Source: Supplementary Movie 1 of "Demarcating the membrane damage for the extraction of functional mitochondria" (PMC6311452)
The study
The authors build a PDMS microfluidic chip in which a cell suspension and a buffer enter a cross-junction from opposite directions. They vary the flow rate, and so the hydrodynamic stress, and test its effect on the membranes of cultured mammalian cells and on their mitochondria (HEK293, C2C12 and SH-SY5Y).

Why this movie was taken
To check how cells travel in the channel, whose design includes a necking section meant to control their lateral position. It is a single-panel, unstained greyscale high-speed camera view of the cross-junction. No fluorescent marker is mentioned. Flow rate is 20 µL/min, the lowest of the range used (20-100 µL/min). The cell line and buffer are not stated for this movie. The stated channel cross-section is 30 µm wide and 60 µm high. Scale bar 50 µm. There are 46 frames; the printed clock runs from 0 to 450 ms, about 10 ms per frame. The paper gives camera rates of 4,000-8,000 frames per second and playback at 10 fps, so the printed clock may not be true elapsed time.

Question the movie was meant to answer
Where across the channel width do the cells travel, and what path do they take at the junction?

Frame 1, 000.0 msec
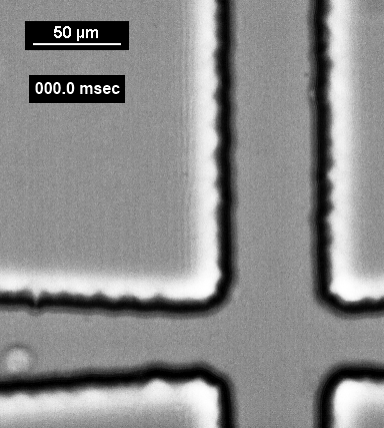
This is a cross-flow device in which suspended mammalian cells meet a stream of buffer head-on. The two streams should turn into the perpendicular outlets, creating a near-stagnant point at the centre with strong stretching around it. Such flow pulls on a cell's plasma membrane and the actin cortex beneath it. In the wider study, raising this stress is the means of opening the membrane while sparing the mitochondria inside. Here, at the lowest flow rate, the question is where cells lie across the inlet and which path they take, since position sets the stress each cell meets.

One cell is now in the inlet, roughly 110 µm short of the junction. It is nearly round, its bright core about 12 µm across and its dark rim about 20 µm, with a smooth, continuous outline, as expected of a detached cell held round by cortical tension and not yet clearly deformed. It travels about 10 µm off the midline, beside one of the two walls that converge to form the neck. A dark speck lies on the other side of the inlet and a small bright particle at the mouth of one outlet; both are far smaller than the cell, probably debris or fragments. Contrast comes from refractive index, so neither mitochondria nor small membrane pores can be judged.

A single frame shows no motion. The stated flow and cross-section imply a mean speed near 0.2 m/s, so 10 ms per frame is probably not true elapsed time.

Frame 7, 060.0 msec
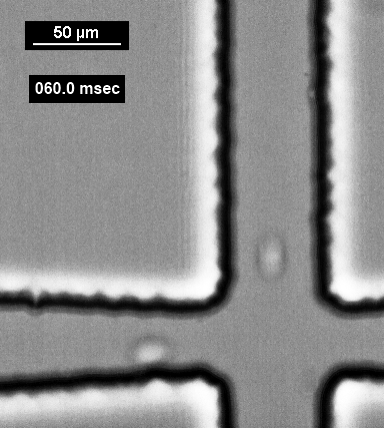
The first cell is carried through the neck, slows as it enters the junction, then turns and speeds up into one outlet. Its step shortens from about 31 µm per frame to about 22 µm, then lengthens to about 41 µm, as expected near a stagnation region followed by extension. The narrowing channel brings it from about 10 to 7 µm off the midline. It becomes a slightly taller oval in the turn, perhaps because the flow stretches its cortex. Its further lengthening along the outlet is no evidence of stretch: its side rims stay dark while its leading and trailing rims fade, as motion blur of about a fifth of a step would produce. Its outline stays continuous, so gross bursting is not seen, but small pores cannot be excluded.

The cell approached near one wall yet left through the outlet on the opposite side, close to that channel's midline. A balanced split would favour the nearer outlet, so outflow is probably unequal. The small bright particle runs up the same outlet close to its inlet-side wall at only about 28 µm per frame, and the dark speck creeps along the other inlet wall at about 10 µm per frame, as slow near-wall fluid should carry them. A second cell follows almost the same off-centre track as the first, already slightly oval from wall shear, blur or its own shape.

These steps fit the expected 0.2 m/s only at about 0.1–0.25 ms per frame, supporting the earlier doubt about the clock.

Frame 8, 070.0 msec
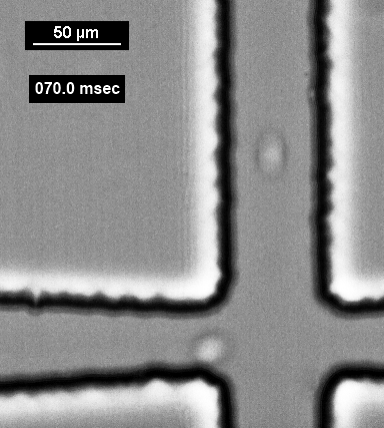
The first cell is swept down the outlet near its midline, covering about 58 µm in this frame interval against about 41 µm before, so it is still being accelerated out of the junction. It looks elongated along the flow, with a bright core of about 14 by 9 µm and a continuous outline. The shape it had in the turn, smeared along its motion by about a fifth of a step, would look almost the same, so no added stretch of its cortex is shown. Beneath the blur it keeps only the modest oval it had in the turn.

The second cell reaches the mouth of the neck, still about 6 µm off-centre on the same side, after a step of about 34 µm. Its oval body now looks rounder, probably because slowing inflow compresses it along its path, but rotation would look similar.

The outlet is wider than the neck, so the first cell's higher speed there supports unequal outflow, stronger buffer inflow, or both.

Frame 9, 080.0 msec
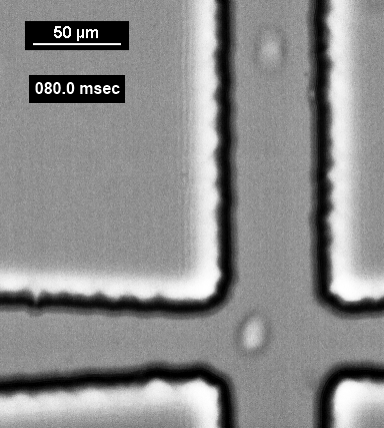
The second cell enters the junction and is stretched across its line of approach. It slows, covering about 26 µm in this interval against 34 µm before, and begins to drift toward the outlet the first cell took. Its core changes from about 14 by 11 µm to an oval of about 16 by 9 µm, with its long axis close to the outlet direction. The cell is already turning, so blur along its path adds some of that length, but probably too little to account for the whole change. Opposing inflow probably squeezes the cell while outflow pulls on its cortex, though an already oval cell that rotated could look similar. Its outline remains continuous, with no visible rupture.

The first cell's step holds at about 59 µm, so its acceleration has ended and with it, probably, most of the stretching along the flow. It stays near the midline and still looks oval, mainly through motion blur, so slow recovery of its cortex need not be invoked. The dark speck, still hugging the opposite inlet wall, rounds the corner toward the same outlet.

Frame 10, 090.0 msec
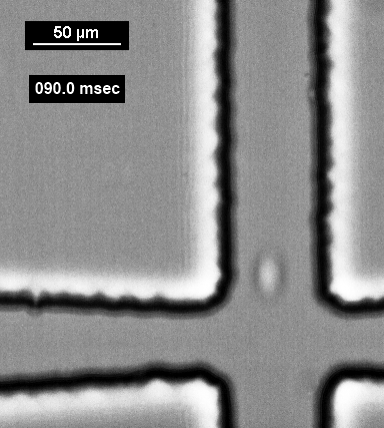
The second cell is now drawn out of the junction into the same outlet as the first, and its slightly tilted long axis swings into line with the accelerating flow. Its step grows from about 26 to 35 µm and its core looks longer, about 17 by 8.5 µm against 16 by 9 µm. Its end rims have faded while its sides stay dark, and motion blur explains the extra length without more stretch. The oval it acquired in the turn therefore persists rather than grows. The outline stays continuous, with no gross rupture.

Although it entered on the side away from this outlet, the cell now lies about 4 µm to the inlet side of the outlet midline. Two cells have thus taken nearly the same path, which makes a consistent flow bias more likely than chance, though two is few. The dark speck from the other side of the inlet enters this outlet too, beside its inlet-side wall, so fluid from both sides of the inlet drains this way. The first cell has left the view, and no third cell has appeared.

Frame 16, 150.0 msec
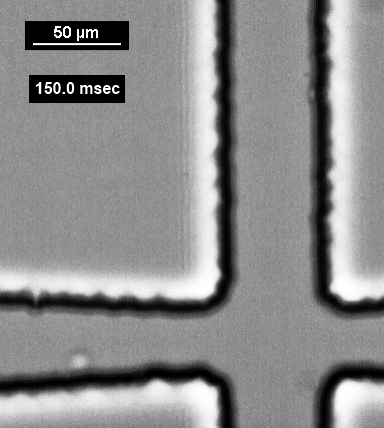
The second cell completes the same escape as the first. It accelerates until its step reaches about 57 µm per frame, holds that speed near the outlet midline and leaves the view. Its outline stays continuous. Its length holds while its core widens slightly, from about 8.8 to 9.5 µm, perhaps because its cortex begins to recoil once the stretching flow eases, but defocus or rotation could look the same. The dark speck follows it up the outlet at only about 13 µm per frame, still beside the inlet-side wall, so slow fluid from the inlet's other wall reaches the same outlet.

After two frames without cells, a third cell arrives in the inlet, now about 80 µm short of the junction. It is small and nearly round, its bright core about 8–9 µm across, so the inlet flow has not visibly deformed it. It lies roughly 11–12 µm off the midline beside the wall away from that outlet, the third cell on that side, which suggests that entry position is consistently biased. Its step of about 26 µm is a little below the first cell's 29 µm, probably because fluid near a wall moves more slowly. Whether it shares the same outlet is not yet shown.

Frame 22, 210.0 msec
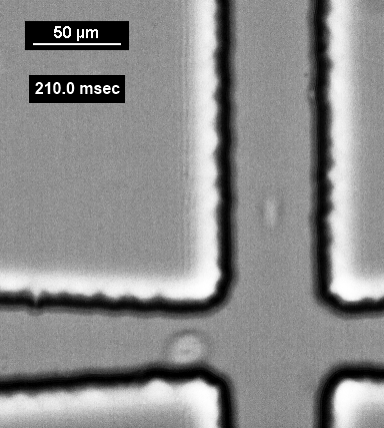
The third body takes the same path as the first two cells, and a larger fourth cell follows it. The third stays about 10–11 µm off the midline until the corner, slows from about 27 to 19 µm per frame, then crosses into the same outlet and accelerates to about 54 µm. Fluid beside the near wall should be the first to peel into the nearer arm. That even this body does not weakens the earlier assumption of two draining outlets: the near arm probably takes little outflow, or may feed inward.

The third body is nearly round in the junction, then looks drawn out along the outlet. Motion blur explains most of that length; some real stretching is possible but cannot be separated in so small a body. Beside the fourth cell it looks small enough to be a small cell or a fragment.

The fourth cell, about 23 µm across with its rim, speeds up through the neck while its offset falls from about 9 to 6 µm, probably because the converging channel and its own size keep its centre away from the wall. It is slightly oval and tilted, with its leading side toward the midline, consistent with wall shear, and its outline is intact.

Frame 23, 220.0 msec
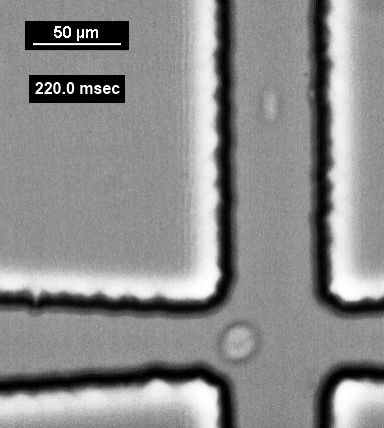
The fourth cell enters the junction and changes shape, as expected if the slowing stream compresses it along its approach while outflow begins to pull across it. It goes from longer along the inlet to longer toward the outlet. Part of its earlier inlet length is motion blur, but its long axis now stands about 40° from its curving path, so blur alone does not explain the new shape. The second cell changed similarly, which favours a flow effect, but rotation remains possible, and the nearby wall may have hidden part of the earlier outline. The membrane boundary stays continuous.

The cell covers about 30 µm and shifts about 4 µm toward the outlet the others took, now nearly on the inlet midline. Its turn is not complete, but this is the same bias.

The small third body covers about 60 µm near the outlet midline, slightly faster than before. It still looks elongated, about 16 by 6 µm, but at this speed blur makes up most of that length, so neither lasting stretch nor slow recoil can be read from it.

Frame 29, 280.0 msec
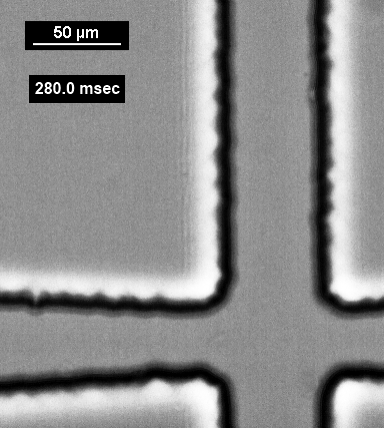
The fourth cell is pulled through its turn into the same outlet as the others. It covers about 27 µm during the turn, then about 52 µm, then holds near 57 µm per frame until it leaves. It looks longer and narrower as it speeds up, but its side rims stay dark while its ends fade, and its shape in the junction smeared by about 11 µm reproduces the picture. Any further stretch of its cortex is therefore within a few per cent; if anything it becomes slightly rounder before leaving, a possible hint of recoil. Its outline stays continuous.

All four bodies, despite their different sizes and off-centre entry positions, have now taken one outlet. This strengthens the case for biased flow rather than sorting by size. The large cell runs about 3–4 µm to the inlet side of the outlet midline.

A very faint body, first detectable in the inlet at 250, has followed within about 2–3 µm of the midline at 30–36 µm per frame and is now at the junction's edge. Dark specks also pass, one of them creeping beside the wall at about 13 µm per frame. The faint body may be a defocused or leaky cell, or debris.

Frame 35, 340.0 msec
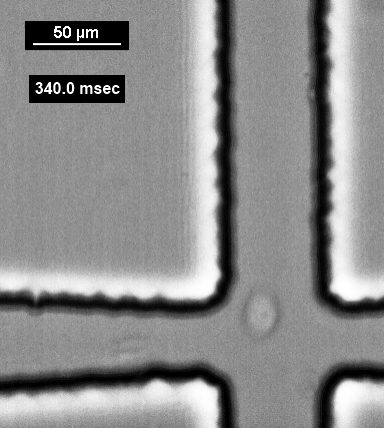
Another large cell slows as it enters the junction, then begins its turn into the outlet used by the others, and the flow probably stretches it there. Its step rises through the neck from about 27 to 33 µm, then falls to about 26 µm in the turn. Its core is slightly longer along the inlet, then tilts, and is now about 13 by 19 µm, longer along the outlet. Some stretching is likely, but rotation and motion blur contribute. Its outline stays continuous. The cell runs about 7 µm, then 5 µm, then about 3 µm off the inlet midline as the neck narrows.

The faint body takes the same outlet ahead of this cell, reaching about 50–56 µm per frame, and a second faint, striated body follows in the inlet. The first, which came in closest to the inlet midline, runs about 6–7 µm to the inlet side of the outlet midline, farther over than the off-centre cells. Layered flow would give just this order. The faint bodies may be defocused cells at other depths, fragments, or leaky cells with low refractive index; contrast alone cannot show membrane damage.

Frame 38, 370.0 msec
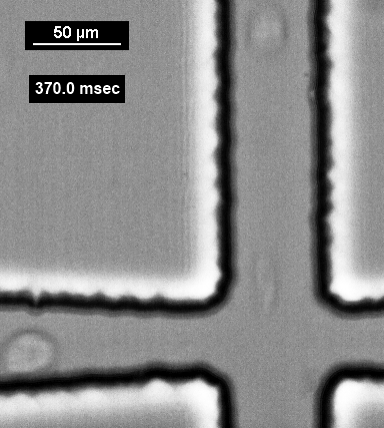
The large cell is carried out through the same outlet as the others. Its step rises from about 48 to 57 µm per frame and then holds, about 3 µm to the inlet side of the midline. It stays oval in outline, but its faded ends and dark sides show that motion blur supplies much of the length; allowing for that, it is, if anything, slightly rounder than in the turn. The outline stays continuous.

The faint striated body makes the same turn at about 30–34 µm per frame. Its paired streaks swing from the inlet to the outlet direction and lengthen as they draw closer together. Soft material stretched along the flow, perhaps a leaky cell or debris, would do this, but the streaks follow the direction of motion throughout, so blur of a defocused body is at least as likely. It is the seventh cell-sized body to use this outlet.

A very large cell arrives, its core about 25 by 19 µm, roughly 5–7 µm off the midline. It nearly fills the space beside the wall away from the outlet, and its flatter wall side may reflect squeezing or just the wall's dark edge.

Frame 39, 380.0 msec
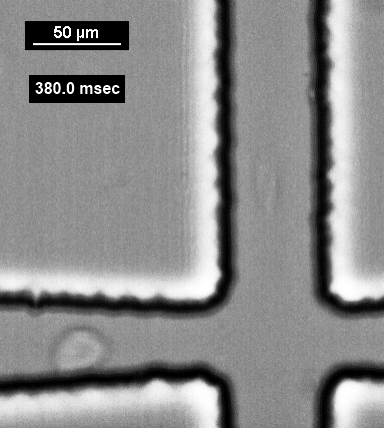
The very large cell moves into the narrowing inlet beside the wall away from the outlet, and its shape is probably skewed by shear. It covers about 29 µm, similar to smaller cells, and lies roughly 4–6 µm off the midline on the same side. Its core keeps its size, about 25 by 19 µm, but the teardrop form is clearer, tapering back toward the wall with its blunt end ahead on the midline side. Slower fluid at the wall could hold back that part of the cortex while faster fluid carries the rest forward. Rotation of an already irregular cell, or contact with the wall, could look similar, and the wall's dark edge hides part of the outline. No material visibly leaks out, so there is no sign of gross rupture.

The faint striated body accelerates to about 55 µm per frame near the outlet midline, close to the speed of the cells. Its streaks do not lengthen further and fade, so stretching has probably eased, though low contrast and blur make this uncertain. The previous large cell has left the view.

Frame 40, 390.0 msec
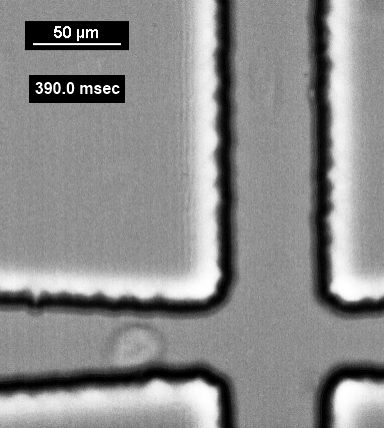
The very large cell speeds up through the neck and keeps its skewed shape, so whatever distorts it is probably sustained rather than a passing knock. Its step rises from about 29 to 32 µm, as expected when the same flow passes through a narrower gap. The cell now spans roughly three-quarters of that gap, so wall shear should act on more of its cortex than in smaller cells.

The core still tapers backward toward the wall away from the outlet, with little change in size or tilt. A freely tumbling cell would be expected to turn, so rotation is a less likely cause of the teardrop. Continued shear, a fixed irregular shape or the wall's dark edge hiding part of the outline all remain possible. The cell does not stall at the wall, and its visible outline stays continuous.

Its centre lies about 4 µm off the midline on the same side, probably because the converging walls leave so large a cell little room to be farther over. The faint body, barely detectable, continues along the outlet at about 55 µm per frame.

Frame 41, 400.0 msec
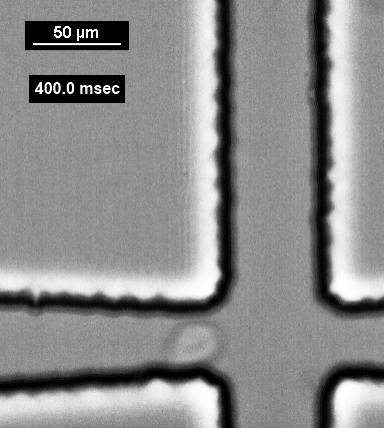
The very large cell reaches the mouth of the neck still skewed and keeps its dimensions, so the braking flow of the junction has not yet flattened it. It covers about 34 µm, a little more than its previous step, so it has not begun to slow. Its core stays near 25 by 18 µm while its long axis tilts about 10° more toward the outlet. The converging flow therefore does not measurably draw out the cortex here; it turns the body slightly, and the wall's dark edge still hides part of the cell.

The cell, with its rim, now fills most of the neck and lies about 2 µm off the midline on the same side, so its bulk leaves it little room to be farther off-centre. It passes without stalling. A darker streak runs along the core; it could be the nucleus, a fold or an optical effect. The outline stays continuous, with no visible leakage.

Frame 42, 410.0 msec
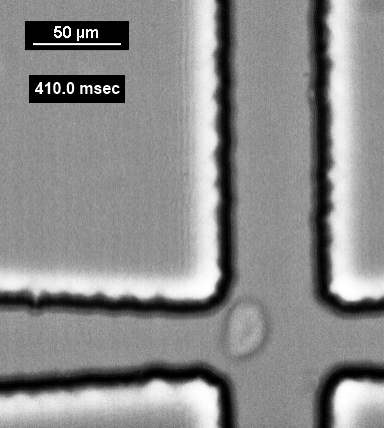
The very large cell enters the junction and swings toward the outlet used by the others, mostly turning as a body rather than being newly stretched. Its step eases from about 33 to 30 µm, and it shifts about 8 µm across the inlet midline. Its long axis steepens from about 35° to 75° from the inlet direction, while the core stays near 31 by 21 µm. Swinging the axis this far by stretch alone should have lengthened the cell noticeably. The faint inner streak seems to turn with it, which favours a real internal structure such as the nucleus or a fold.

The tapered end, now clear of the wall, still trails on the inlet side. The earlier idea that the wall's dark edge made the teardrop is therefore unlikely. Either this cell is intrinsically irregular, or its cortex recovers slowly from earlier shear. Its outline stays continuous, with no gross rupture, and it passes close to the inner corner.

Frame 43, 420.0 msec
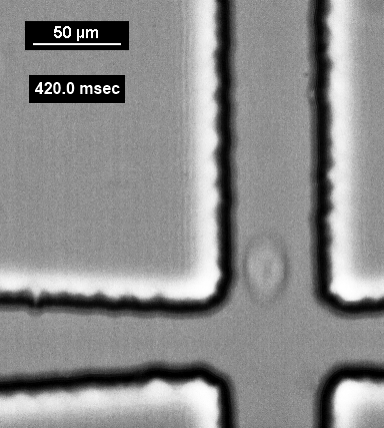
The very large cell is carried out of the junction into the same outlet, the eighth cell-sized body to go that way, and swings almost into line with it as the flow speeds up again. Its step rises from about 30 to 36 µm. With its rim it looks longer, but its core does not lengthen and both ends fade while the sides stay dark. Its shape in the junction, turned and smeared by about 9 µm along its motion, accounts for the change, so faster fluid ahead has not measurably drawn out its cortex.

The teardrop has become a more even oval, narrowing gently at its trailing end. Blur would round the taper in this way, so the cell may still be irregular, and a change in the cortex is not shown. The inner streak has turned with the body again, strengthening the case for a real structure inside. The cell lies about 4–5 µm to the inlet side of the outlet midline, and its outline stays continuous, with no gross rupture.

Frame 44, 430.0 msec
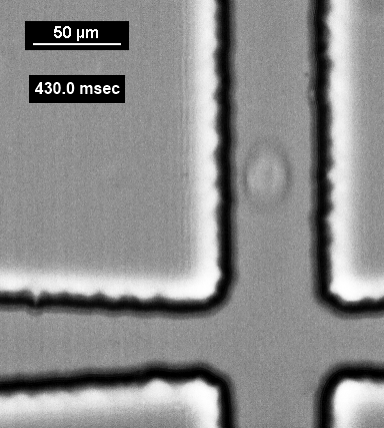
The very large cell is swept down the shared outlet and accelerates sharply, but its body does not draw out further, so the stretching flow has probably done most of its work on the cortex. Its step jumps from about 36 to 53 µm, close to what the other cells reached. Its core looks shorter and rounder, about 23 by 19 µm against 25 by 18 µm.

The faster cell is smeared slightly more, yet allowing for that it is about 6% shorter and 6–7% wider than in the junction. Slight recoil of the cortex would do this, as would rotation about its long axis or a change of focus, and the softened ends leave the difference near measurement error.

The cell runs about 4 µm to the inlet side of the outlet midline, as other large cells did. The inner streak is now too faint to follow reliably. The outline remains continuous, with no gross rupture, and no new cell is visible in the inlet.

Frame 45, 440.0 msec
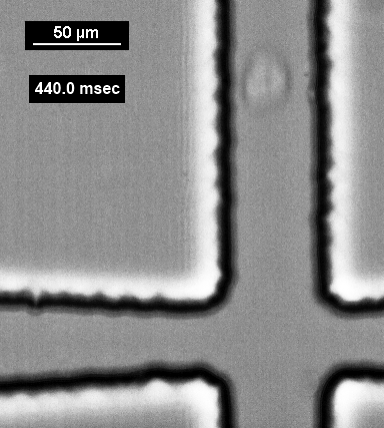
The very large cell has reached its cruising speed in the shared outlet and keeps its shape, so stretching along the flow has largely ended. It covers about 54 µm, hardly more than the previous 53 µm, and so moves at nearly the same rate as the smaller cells. Its core stays near 24 by 19 µm, slightly rounder than in the junction but no rounder than a moment ago. Any cortical recoil has therefore been small, and the longer outline owes much to motion blur rather than to outlet shear holding the cell oval.

The inner streak is clearer again, now running along the flow, so its earlier fading was probably optical; a nucleus edge or fold remains a guess. The core looks narrower at its leading end, whereas it formerly tapered behind; a deformable or rotating cell could do this, but blur could mislead.

The cell stays about 3–4 µm to the inlet side of the midline. Its outline is faint but continuous, with no gross rupture, and no new cell follows.

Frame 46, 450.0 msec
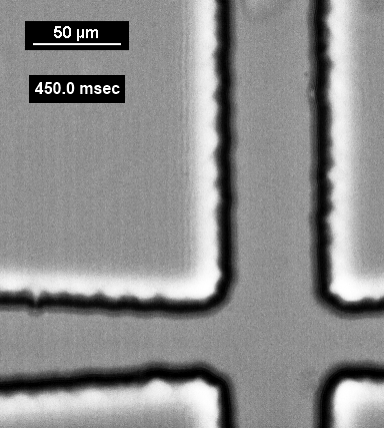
The very large cell leaves the view still moving fast, with no sign of further stretching. Only its trailing end remains, still to the inlet side of the outlet midline. The visible outline is continuous and no shed material trails behind, so gross rupture is not seen; recovery or small pores cannot be judged.

In this movie, then, cells enter up to about 12 µm off-centre beside the inlet wall away from the outlet, and all eight cell-sized bodies turn into that outlet. Smooth, layered flow probably explains their final positions: bodies nearest that wall turn last, beside the opposing buffer, and end near the outlet midline; bodies nearer the inlet midline end farther to the inlet side; and a dark speck from the other inlet wall ended against the outlet's inlet-side wall. The neck brings cells closer to the midline, the largest to about 2 µm, but smaller cells stay about 6–10 µm off. Their brief stretching probably depends on this path as well as on flow rate; in other cross-slot work, entry position sets how cells deform [PMC8471242].

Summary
Suspended cells are carried through a narrowing inlet, meet opposing buffer and are turned into a perpendicular outlet, where accelerating flow should pull on their membrane and cortex. Eight cell-sized bodies pass: six distinct ones and two faint ones, with a few tiny specks. The first enters at 000, turns around 050–060 and is then swept away. The second follows and leaves after 110; a small third body arrives at 140–150. A larger fourth turns at 220. A faint body appears in the inlet at 250 and reaches the junction at 280; another large cell turns by 340, followed by a second faint, striated body. A very large cell arrives at 370, turns at 410 and leaves at 450.

Distinct bodies slow at the junction, where some become oval across their approach, then accelerate to about 50–60 µm per frame. Most of their apparent lengthening in the outlet is motion blur of about a fifth of a step. Outlines stay continuous, so no gross rupture is seen, though small pores and mitochondrial damage cannot be judged. At the paper's camera rates, the whole clip probably lasts only 6–11 ms.

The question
The movie partly answers it. In the inlet, cells travel off the midline, on the side away from the outlet they take: about 7–12 µm where they enter. Both walls converge, and the neck brings them closer, to about 10 µm off for the smallest (170), 6–7 µm for the first two (030, 070), 5–6 µm for large cells (210, 320) and 2 µm for the very large one (400). Necking thus narrows the offset, most for large cells, but does not put most cells on the midline. The path is clear: all eight take the same outlet (060, 090, 210, 240, 300, 340, 370, 420). There, bodies from nearest the wall run near the midline, large cells about 3–5 µm to the inlet side, and the first faint body, which came in nearest the inlet midline, 6–7 µm. Eight bodies at one flow rate, without an un-necked control or depth view, cannot show what necking contributes or how typical this path is.

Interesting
First, every cell-sized body uses one outlet, and speed there is high although that channel is wider than the neck. A dark speck from the other inlet wall joins it too, along the outlet's inlet-side wall (000–130), so fluid from both sides of the inlet drains this way. Probably the opposite arm carries little outflow or feeds inward, so cells may meet a different stress from that of a symmetric cross. I am fairly sure of the bias, not its cause. Tracer beads and outlet flow measurements would test it.

Second, once blur is allowed for, the distinct cells other than the small third body show no stretch in the outlet beyond about 5% of their shape in the turn, and several become slightly rounder on the way out. The cortex may deform mainly at the junction and begin to recoil within a few frames, but rotation or focus could mimic this. Confidence is high for blur, low for recoil. Shorter exposures, with actin-disrupted cells and rigid beads, would help.

Third, the faint bodies and the very large cell's inner streak suggest a mixed population. The faint bodies could be leaky cells, debris or defocused cells, their streaks partly blur; the inner streak could be a nuclear edge, a fold or a cell–cell boundary. Confidence is low. Propidium iodide, membrane and nuclear dyes, with focal scans, would separate these.

